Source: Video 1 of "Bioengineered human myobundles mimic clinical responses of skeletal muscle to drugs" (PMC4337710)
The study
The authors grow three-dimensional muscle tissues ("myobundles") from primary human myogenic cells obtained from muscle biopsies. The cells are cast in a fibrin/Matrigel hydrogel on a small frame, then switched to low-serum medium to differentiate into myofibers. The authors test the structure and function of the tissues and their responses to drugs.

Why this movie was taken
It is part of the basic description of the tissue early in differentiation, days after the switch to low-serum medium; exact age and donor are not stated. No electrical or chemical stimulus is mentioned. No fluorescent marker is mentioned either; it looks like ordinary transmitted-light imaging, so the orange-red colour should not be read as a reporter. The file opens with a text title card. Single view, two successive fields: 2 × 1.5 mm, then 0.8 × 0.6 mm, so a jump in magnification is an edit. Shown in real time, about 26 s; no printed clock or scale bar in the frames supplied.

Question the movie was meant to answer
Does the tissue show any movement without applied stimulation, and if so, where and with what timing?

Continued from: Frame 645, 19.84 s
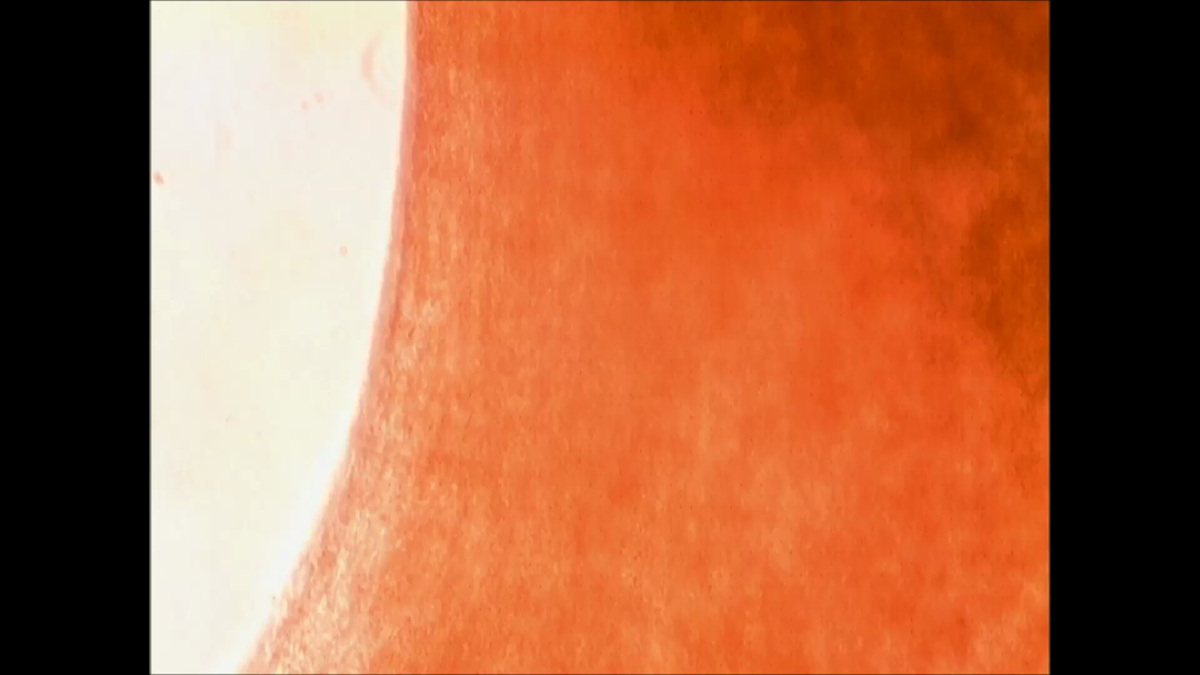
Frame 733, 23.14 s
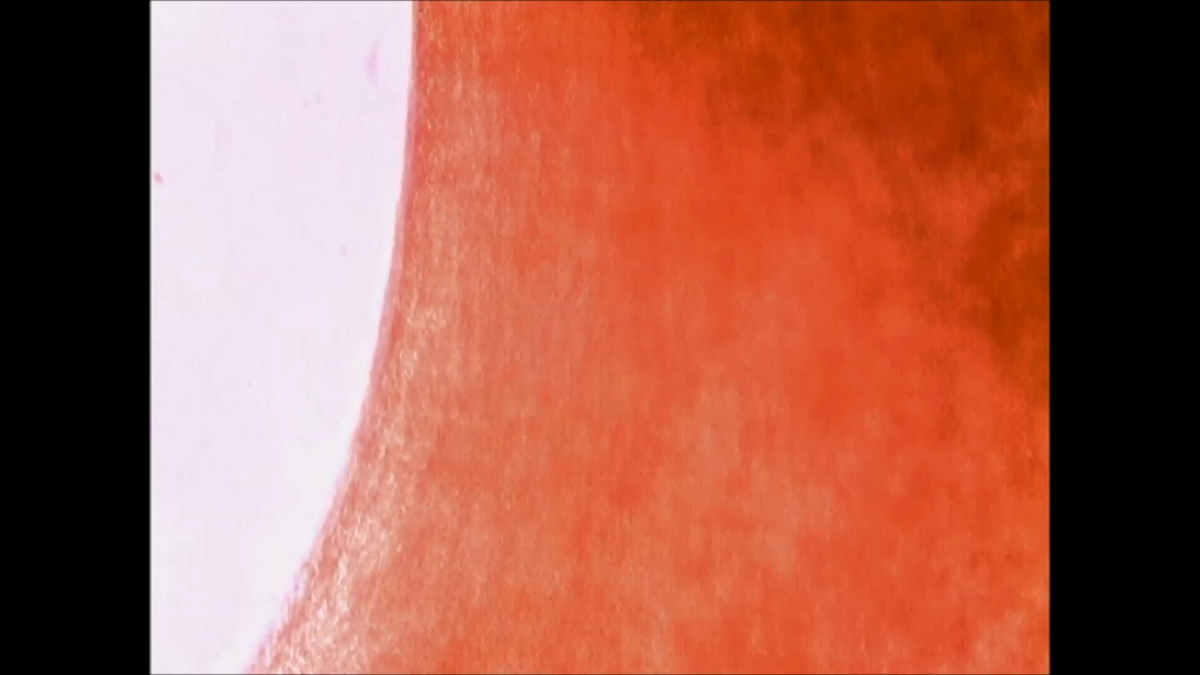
The tissue twitches rhythmically. After releasing the previous pull it makes five more, with the free edge furthest inward near 20.45, 21.15, 21.8, 22.45 and 23.1 s, about 0.65 s apart. Each carries the edge some 11-15 µm inward and about 10 µm toward the flare within about a quarter of a second and is released more slowly, while a speck in the medium stays put. Every return is complete, so resting tension is not changing.

About 1.5 contractions a second, with little change in size, suggests a pacemaker-like excitation cycle in the myotubes followed each time by calcium clearance. It is somewhat slower than the two per second of the wider views; a different tissue, temperature or moment could explain that.

Darker tissue opposite the free edge deepens with each inward pull and recedes with each return while the medium's brightness stays constant, so real tissue is thickening or being drawn into view. Edge and deep tissue move on nearly the same timing, as expected from coordinated firing or from one strong group dragging the rest.

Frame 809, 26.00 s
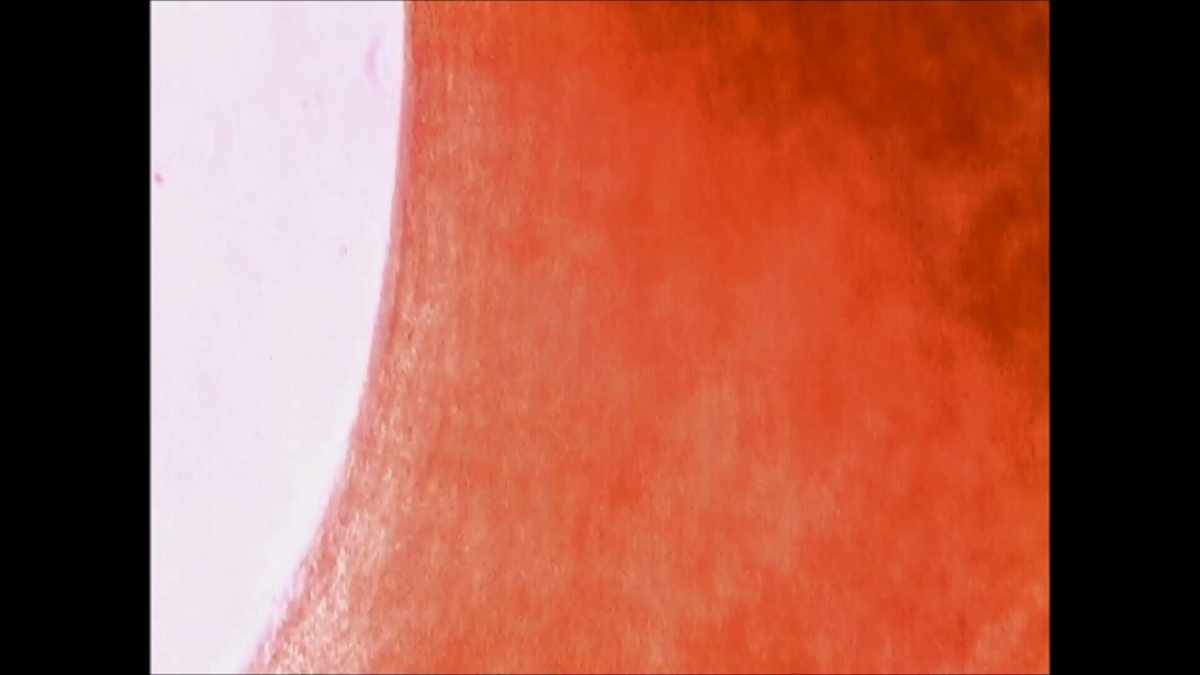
The tissue keeps beating to the end, with inward pulls peaking near 23.7, 24.35, 25.05 and 25.55 s and another rising at 26.0 s. Intervals vary modestly, between about 0.5 and 0.75 s, and each pull is 10-14 µm inward, followed by a full return with a speck in the medium fixed. The deep dark tissue deepens and recedes with every beat, which supports real tissue movement.

All regions move together, but deep tissue and the edge nearer the flare start about 40 ms before the edge farther along, roughly 0.4 mm away. Frames some 75 ms apart make this small lag uncertain. It is far slower than the 150-200 cm/s spread of action potentials in cultured rat myotubes (PMC5095645), so it more likely reflects mechanical transmission or uneven force build-up. The flareward movement also halves along the free edge toward the flare, so the tissue between shortens slightly at each beat.

Overall, the movie supports rhythmic, spontaneous-looking contraction of whole stretches of tissue. It does not separate synchronous firing from strong groups dragging neighbours through the shared matrix.

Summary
Human myogenic cells in this tissue have pulled their gel into taut cords that flare toward probable anchors, with streaks suggesting that myotubes align along the tension. With no nerve supply described, any twitch would have to arise in the muscle itself: calcium release lets myosin pull on actin, then calcium clearance and gel elasticity restore the shape. Individual myotubes, sarcomeres and calcium are not resolved here.

All three views contract rhythmically. The first cord (1.28-8.5 s) is pulled 10-20 µm toward its flare about every 0.5 s, with a sideways sway. The second (8.64-18.34 s) beats at the same rate; its pulls shrink from about 20 µm to under 10 µm by 13-14 s, recover to about 15 µm and weaken again after 17 s, while the interval stays near 0.5 s. In the closer view, after stillness at 18.64-18.79 s, eleven pulls of 10-15 µm inward follow from 18.9 to 25.6 s, about every 0.65 s. Nearby reference objects hardly move, and no progressive shortening appears.

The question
Yes, the tissue moves with no stimulus described, although the movie cannot itself prove that none was applied. Timing is rhythmic: about 2 contractions a second in both wide views and 1.5 in the closer one, with modest irregularity. Unstimulated human myobundles elsewhere had a dominant frequency of about 1.2 Hz (PMC9282836), and nerve-free human muscle tissues twitched spontaneously after 10-12 days in culture (PMC6516829). Each beat is a quick stroke toward the flare (roughly 0.2 s) and a slower return (about 0.3-0.4 s), as expected of a twitch.

Movement carries whole stretches of the narrow cord and fades toward the probable anchor, so tissue near the anchor shortens slightly at each beat. At closer view, edge and deeper tissue move together. Where excitation starts is not shown, and shared motion does not separate synchronous firing from passive dragging.

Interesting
1. The second cord's pulls waxed and waned while its interval stayed near 0.5 s. The number of myotubes taking part, or their synchrony, may vary around a steady pacemaker; calcium release per beat could vary instead. Confidence: high for the movement, low for the cause. Test: calcium imaging of individual myotubes across strong and weak beats.

2. In the closer view, edge and deep tissue moved together for eleven beats, the flare side perhaps 40 ms ahead. Myotubes may be electrically coupled, as cultured rat myotubes appear to be, possibly through unfinished fusion (PMC5095645), or a strong group may drag the rest. Confidence: high for shared motion, low for electrical coupling. Test: calcium imaging with contraction blocked by a myosin inhibitor, then with a gap-junction blocker.

3. The two wide views beat at nearly the same rate, close to 2 per second, but the closer view at 1.5. This may reflect a shared membrane or calcium cycle, the same culture, a temperature difference, or undescribed pacing. Confidence: high for the rates, low for the cause. Test: long unstimulated recordings of several tissues at controlled temperature, with sodium-channel block to see whether action potentials set the rhythm.

